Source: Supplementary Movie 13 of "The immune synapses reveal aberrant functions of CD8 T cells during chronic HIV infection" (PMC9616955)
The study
The authors place human CD8 T cells from the blood of HIV-negative people and people living with HIV on glass-supported planar lipid bilayers that mimic a target cell surface. The bilayers carry anti-CD3 antibody and the adhesion ligand ICAM-1. They film the contacts the cells form and the release of granules there.

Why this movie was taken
It is one of a set recording granule release in cells with different types of contact. It is a single-panel three-colour overlay. Green is anti-CD3 antibody (Alexa Fluor 488, TIRF), showing where TCR/CD3 is engaged. Blue is ICAM-1 (Cy5, widefield), bound by LFA-1 on the T cell. Red is soluble anti-CD107a Fab (Alexa Fluor 568, TIRF), which marks CD107a exposed when granules fuse with the cell membrane. Imaging began about 2 min after loading, one frame per minute; the file has 28 frames. No clock or scale bar is visible in the frames supplied. The donor's infection status and the T cell subset are not stated for this movie.

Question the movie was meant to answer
Where and when does CD107a signal appear relative to anti-CD3 and ICAM-1, and how do the cell's contact and position change over time?

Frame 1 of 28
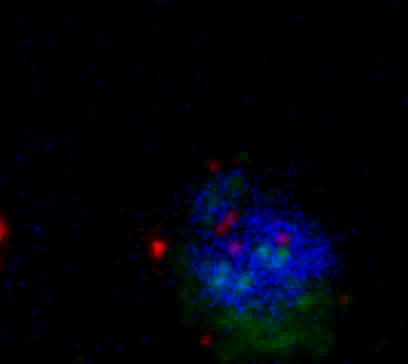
The system is a human CD8 T cell gripping an artificial target membrane. Its TCR/CD3 complexes bind anti-CD3 and trigger signalling, while its LFA-1 binds mobile ICAM-1 and provides adhesion. In stable cytotoxic synapses studied elsewhere, TCRs move inward with actin flow, an LFA-1 ring surrounds them, and lytic granules fuse inside it, delivering perforin and granzymes to a confined space. Motile T cells instead form asymmetric contacts, or kinapses. Fusion exposes the granule membrane protein CD107a to the soluble Fab, so the movie can test whether release follows TCR engagement, adhesion or neither, and whether the contact holds its place.

About 2 min after loading, the cell has already engaged both ligands but shows no ring-and-centre pattern. LFA-1 holds ICAM-1 in a broad patch containing several separate anti-CD3 clusters, and a weaker anti-CD3 zone extends beyond the patch on one side. This asymmetry suggests an immature or polarised contact, though one frame cannot show movement. A few small CD107a spots lie within the adhesive patch, mostly beside the anti-CD3 clusters, so some granules have probably fused already. The two brightest CD107a spots lie outside the contact. The nearer one could be released material or Fab stuck to the bilayer; the other sits at the margin of the field beside sparse ICAM-1 signal, so it may belong to a neighbouring cell.

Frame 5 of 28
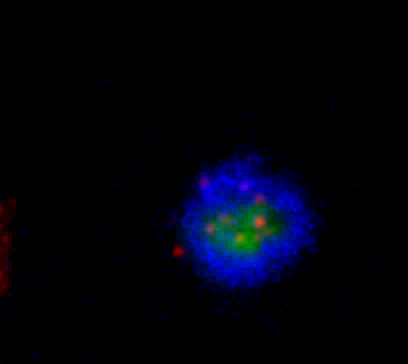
The CD8 T cell has turned its scattered contact into a bull's-eye synapse, and most of the sorting happens within two to three minutes. Anti-CD3-bound TCRs merge into an irregular central domain, while LFA-1-bound ICAM-1 falls to a small fraction of its ring level in that centre and forms a broad, closed ring. Centripetal actin flow and myosin contraction probably drive this sorting. The weak anti-CD3 zone outside the patch is lost early, and the contact then stays in place, so the initial asymmetry now looks more like immaturity than sustained migration.

CD107a follows this organisation imperfectly. Spots first lie mainly beside the TCR-rich area, fade to few, then return in and around the central domain once the ring has closed. Their rise in number suggests new granule fusion near engaged TCRs, although one-minute sampling cannot separate fresh fusion from moving, already exposed CD107a. Two spots within the ICAM-1 ring, where it bulges outward, and one at its outer margin show that exposed CD107a is not confined to the centre.

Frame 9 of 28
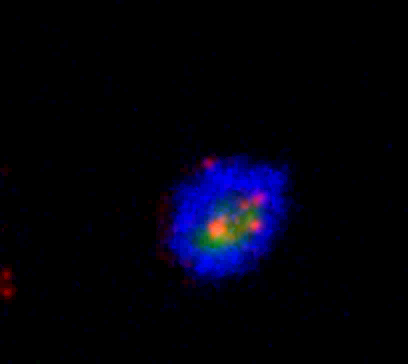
The synapse has moved into stronger degranulation, with CD107a now concentrated in the TCR-rich centre. From a single prominent spot at one side of the central domain, exposed CD107a grows brighter over two minutes and spreads into a band across it; a minute later the brightest patch lies toward the opposite end, with smaller spots remaining near the first. Repeated fusion at different places in the centre probably explains this, though exposed CD107a could also have moved or been partly internalised between frames. Some spots sit at the inner border of the ICAM-1 ring, so release sites are not confined to the densest anti-CD3.

LFA-1 keeps the ring closed throughout, which would help confine secreted perforin and granzymes. In the last minute the contact shrinks and elongates as one side pulls in, and the TCR domain narrows. This could be contraction or early polarisation; the net displacement is still small. Faint CD107a along the opposite outer edge has an uncertain origin.

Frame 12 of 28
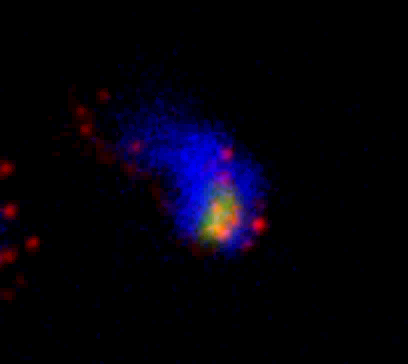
The CD8 T cell is breaking its synapse's symmetry while CD107a remains exposed at engaged TCRs, so the earlier shrinkage now looks more like the start of polarisation. Over three minutes LFA-1 adhesion extends to one side as a broad, dimmer ICAM-1 zone, probably new contact with fewer bonds behind an actin-driven protrusion. The anti-CD3 domain stays almost in place, turns along the new long axis and ends up near the rear. This resembles a synapse-to-kinapse transition, although the cell has so far stretched more than travelled.

CD107a first fills much of the TCR-rich band, then stays with it as it compacts, consistent with continued fusion or retention of exposed protein. By the last minute the ICAM-1 ring is very thin or open behind the TCRs, which could let perforin and granzymes escape. A bright CD107a spot appears at the rear flank, either peripheral fusion or displaced material. The faint outer CD107a follows the advancing side, so it is probably cell-associated.

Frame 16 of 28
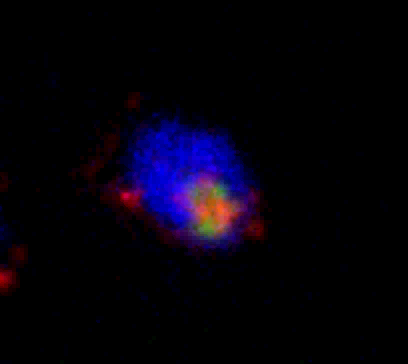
The CD8 T cell abandons its advance and pulls back into a compact contact while its engaged TCRs stay anchored, which weakens the earlier synapse-to-kinapse reading. LFA-1 first strengthens adhesion in the new protrusion, where ICAM-1 brightens, and also re-forms adhesion behind the TCRs, closing the gap there; the far end then withdraws and the contact rounds up. Strong TCR signalling and contractile actomyosin probably hold the cell here. The bull's-eye is only partly restored, however: the TCR domain loosens into lobes and stays off-centre, and ICAM-1 behind it is less than half as bright as in front and thins again by the end, so the seal is probably uneven.

CD107a in the TCR domain becomes patchier and weaker midway, then rises again on one flank and spreads through most of it. The CD107a spot at the rear flank, which keeps its place, stays dim during that rise, so brighter imaging does not explain it; renewed fusion at engaged TCRs is likely, although redistribution could contribute. Discrete CD107a spots in the ICAM-1 zone blur and fade, perhaps by membrane spreading or internalisation. The faint outer CD107a draws in with the retracting edge, then reaches out again on the same side, and a bright patch grows within it, either fusion or accumulated membrane. ICAM-1 with separate CD107a spots at the field margin probably marks a neighbouring cell.

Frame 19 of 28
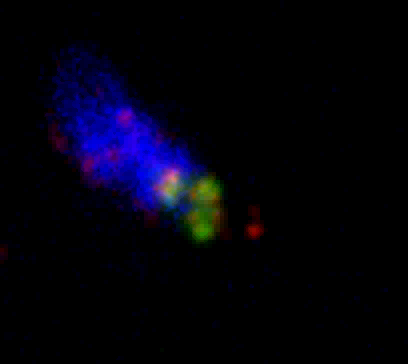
The CD8 T cell now pulls away from its synapse and becomes a polarised, kinapse-like cell, so the previous retraction was a pause rather than a return to stable arrest. Its adhesive contact broadens slightly, then over two minutes stretches away from the TCR-rich end behind a dim ICAM-1 front, probably actin-driven. Just before this, faint CD107a spreads well beyond ICAM-1 on the advancing side, perhaps thin leading membrane not yet held by LFA-1, though a cell beyond the field margin could contribute. LFA-1 adhesion thins and then disappears around the rear, opening the remaining seal.

The engaged-TCR domain splits. One cluster shifts forward within the ICAM-1 zone, while the larger part stays almost where it was, now largely outside it. This rear part could be a tethered tail or TCR-bearing membrane being shed: helper T cells leave trails of TCR-rich vesicles on bilayers when their synapses break symmetry [PMC6748831]. The frames cannot yet tell.

CD107a weakens in the rear TCR cluster but is bright in the forward one, and new spots appear within the adhesive zone, suggesting fusion or redistribution during movement. A CD107a spot behind the cell, fixed in place for about seven minutes, stays put as the ICAM-1 contact leaves, consistent with deposited material.

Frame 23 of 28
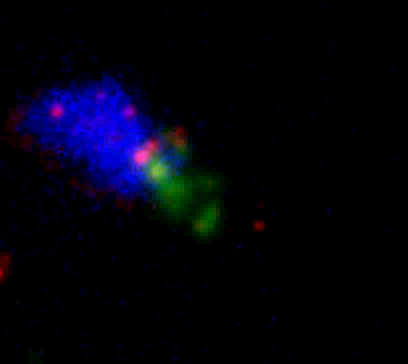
The CD8 T cell now pulls against its engaged TCRs instead of escaping them. Its LFA-1 contact shortens, extends behind a dim ICAM-1 front, compacts again, then fans out and turns toward one flank, and its centre advances by only about a quarter of the earlier ring's width in four minutes. Such pulsing probably reflects cycles of actin protrusion and actomyosin contraction.

The TCR domain is drawn into a trail. Its front end follows at the rear of the ICAM-1 zone, while the far end barely moves and dims. That fits a stretched tail or membrane being left behind, although lifting out of the TIRF field or bleaching could also dim it.

CD107a fades from the forward TCR cluster, while a bright spot appears within the ICAM-1 zone and shifts rearward to border that cluster, which moves up to meet it. Probably a granule fused in the adhesive zone and retrograde flow carried its membrane back. Another spot, among those that appeared as the contact stretched, does not move: the contact turns around it until it lies at the adhesive edge, as deposited material would. Further spots near the front in the last minute suggest that release does not require dense TCR clusters, though redistribution remains possible. In mouse killer T cells, LFA-1 under tension can itself position granule fusion [PMC9184626].

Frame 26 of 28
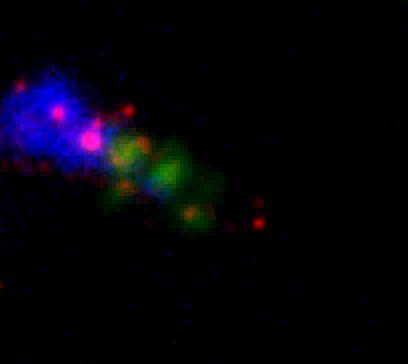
The CD8 T cell now gains ground on its TCR anchor, moving as a kinapse and stringing engaged TCRs out behind it. Its LFA-1 contact stretches forward, shortens as its rear pulls up, then extends again, consistent with protrusion followed by contraction; its front reaches the edge of the field, so its full extent is unseen. The TCR trail separates into clusters: the foremost follows the cell while the farthest stays put. A little ICAM-1 signal reappears between clusters, favouring LFA-1-bearing membrane in a tail or shed fragments over bare anti-CD3.

CD107a behaves in two ways. The bright patch at the rear of adhesion travels forward with the contact, as cell-attached membrane would. Two other spots hold position as the contact passes: one goes from near the front to mid-contact, and another, fixed for about seven minutes, ends outside the rear flank. They are probably anchored to the bilayer, perhaps as released particles. CD107a looks brighter in the travelling patch and among the trailing TCR clusters by the last minute, but immobile spots brighten by a similar factor, so sharper or brighter imaging may explain this and it is not clear evidence of new fusion. Exposed CD107a in the trail nevertheless lies outside the main adhesion zone.

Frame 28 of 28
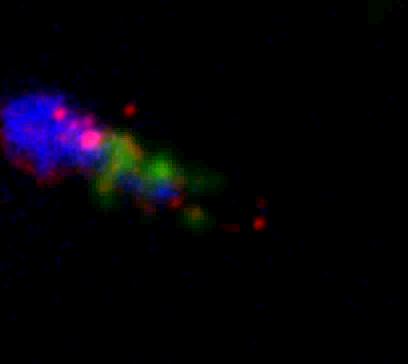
The CD8 T cell ends the movie polarised but no longer gaining much ground. Its LFA-1 contact narrows and its front draws back to about the edge of the field, probably a contractile phase. The nearer TCR clusters barely move and the farthest stays put, brightening and then dimming. Tail ICAM-1 joins the main contact almost continuously for one frame; a minute later a gap opens there and the signal is strongest beside a middle cluster. This strengthens the case for LFA-1-bearing membrane, perhaps a tail restraining the cell and then thinning, though lost ICAM-1 signal does not prove detachment.

The bright CD107a patch stops along with the cell, as cell-attached membrane would, although this pause alone cannot exclude anchoring. CD107a among the trailing TCR clusters rises, then roughly holds, while the immobile spots change less; small spots between the bright patch and the forward spot also persist. Both are consistent with further fusion or with redistribution. The spot beside the rear flank stays isolated, supporting deposition, while faint outer CD107a still follows the cell's edge.

Overall, CD107a appeared first beside scattered TCR clusters, then concentrated over engaged TCRs in a ringed synapse, and later spread across a motile contact and its tail, where no closed ring could confine secreted material.

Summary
CD8 T cells read a target through TCR/CD3, grip it through LFA-1 and fuse granules at the contact, exposing CD107a. About 2 min after loading (frame 1), this cell had scattered TCR clusters within a broad ICAM-1 patch and a few CD107a spots. By about 4–5 min (frames 3–4), it had sorted them into a TCR-rich centre inside a closed LFA-1 ring, probably by centripetal actin flow. CD107a intensified over that centre by about 10–11 min (frames 9–10).

The cell then broke symmetry: adhesion extended to one side and opened behind the TCRs by about 13 min (frame 12). It re-formed there thinly as the protrusion partly retracted by about 17 min (frame 16), leaving the TCRs off-centre but again rich in CD107a. From about 19–20 min (frames 18–19), rear adhesion was lost and the contact polarised like a kinapse and pulsed forward, while engaged TCRs lagged and stretched into a trail. By about 29 min (frame 28), the adhesive contact had moved more than one and a half of its earlier diameters. CD107a was then spread through its rear, among the trailing TCR clusters and in spots left behind. Ring loss therefore did not end CD107a exposure or deposition.

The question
The movie answers this partly. It clearly shows the contact changing from scattered (frame 1) to ringed (frames 3–10), off-centre (frames 13–16), then polarised and displaced, with a TCR-rich tail (frames 19–28). A non-migrating ringed cell from the same set keeps its CD107a concentrated over the TCRs throughout, so the later spread goes with movement.

CD107a location is also clear: a few spots in the adhesive patch at the start, strong in the TCR-rich centre with some at the ring's inner border (frames 9–10), rich again around the off-centre TCRs (frame 16), then in the ICAM-1 zone and tail (frames 19–28).

Release timing is less certain. One-minute sampling cannot separate new fusion from movement or accumulation of exposed CD107a, and the earliest release may precede imaging. Some late brightening (frames 24–26) is shared by immobile spots, so it may be an imaging change. CD107a spots at the field margin probably belong to a neighbouring cell. One cell cannot show how general the sequence is.

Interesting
First, the tail separates into TCR clusters with ICAM-1 alongside some of them (frames 23–28), joined almost continuously to the cell in frame 27 but not in frame 28. Another kinapse-forming cell in the set also strings TCR clusters out behind it. It could be a tether restraining the cell or shed membrane, as helper T cells leave TCR-rich vesicle trails on bilayers [PMC6748831]. LFA-1-bearing membrane is likely; detachment is unproven. A membrane dye with faster imaging, or cutting the tail with a laser, would test this.

Second, three CD107a spots stay fixed while the contact moves: one behind the cell from frame 12, one from frame 19 that starts inside the adhesive zone and ends outside the rear flank, and one near the front from frame 23. Deposition is likely; the contents are unknown, perhaps vesicles or cytotoxic particles. Washing cells off and staining for perforin, granzyme B and membrane lipid would help.

Third, faint CD107a follows the outer edge of the adhesive contact, at times reaching well beyond ICAM-1 (frames 11–12 and 16–17). That is much farther than the roughly 5% of a contact diameter separating the anti-CD3 domain from the ICAM-1 gap, so channel offset alone is unlikely. It could mark exposed protein in peripheral membrane beyond LFA-1 adhesion. However, it favours the same side of the field as the cell turns, and a fainter version of that bias appears around the non-migrating cell, so uneven TIRF illumination may shape it. My confidence is moderate. Reversed illumination, a membrane dye and an isotype Fab control would decide.

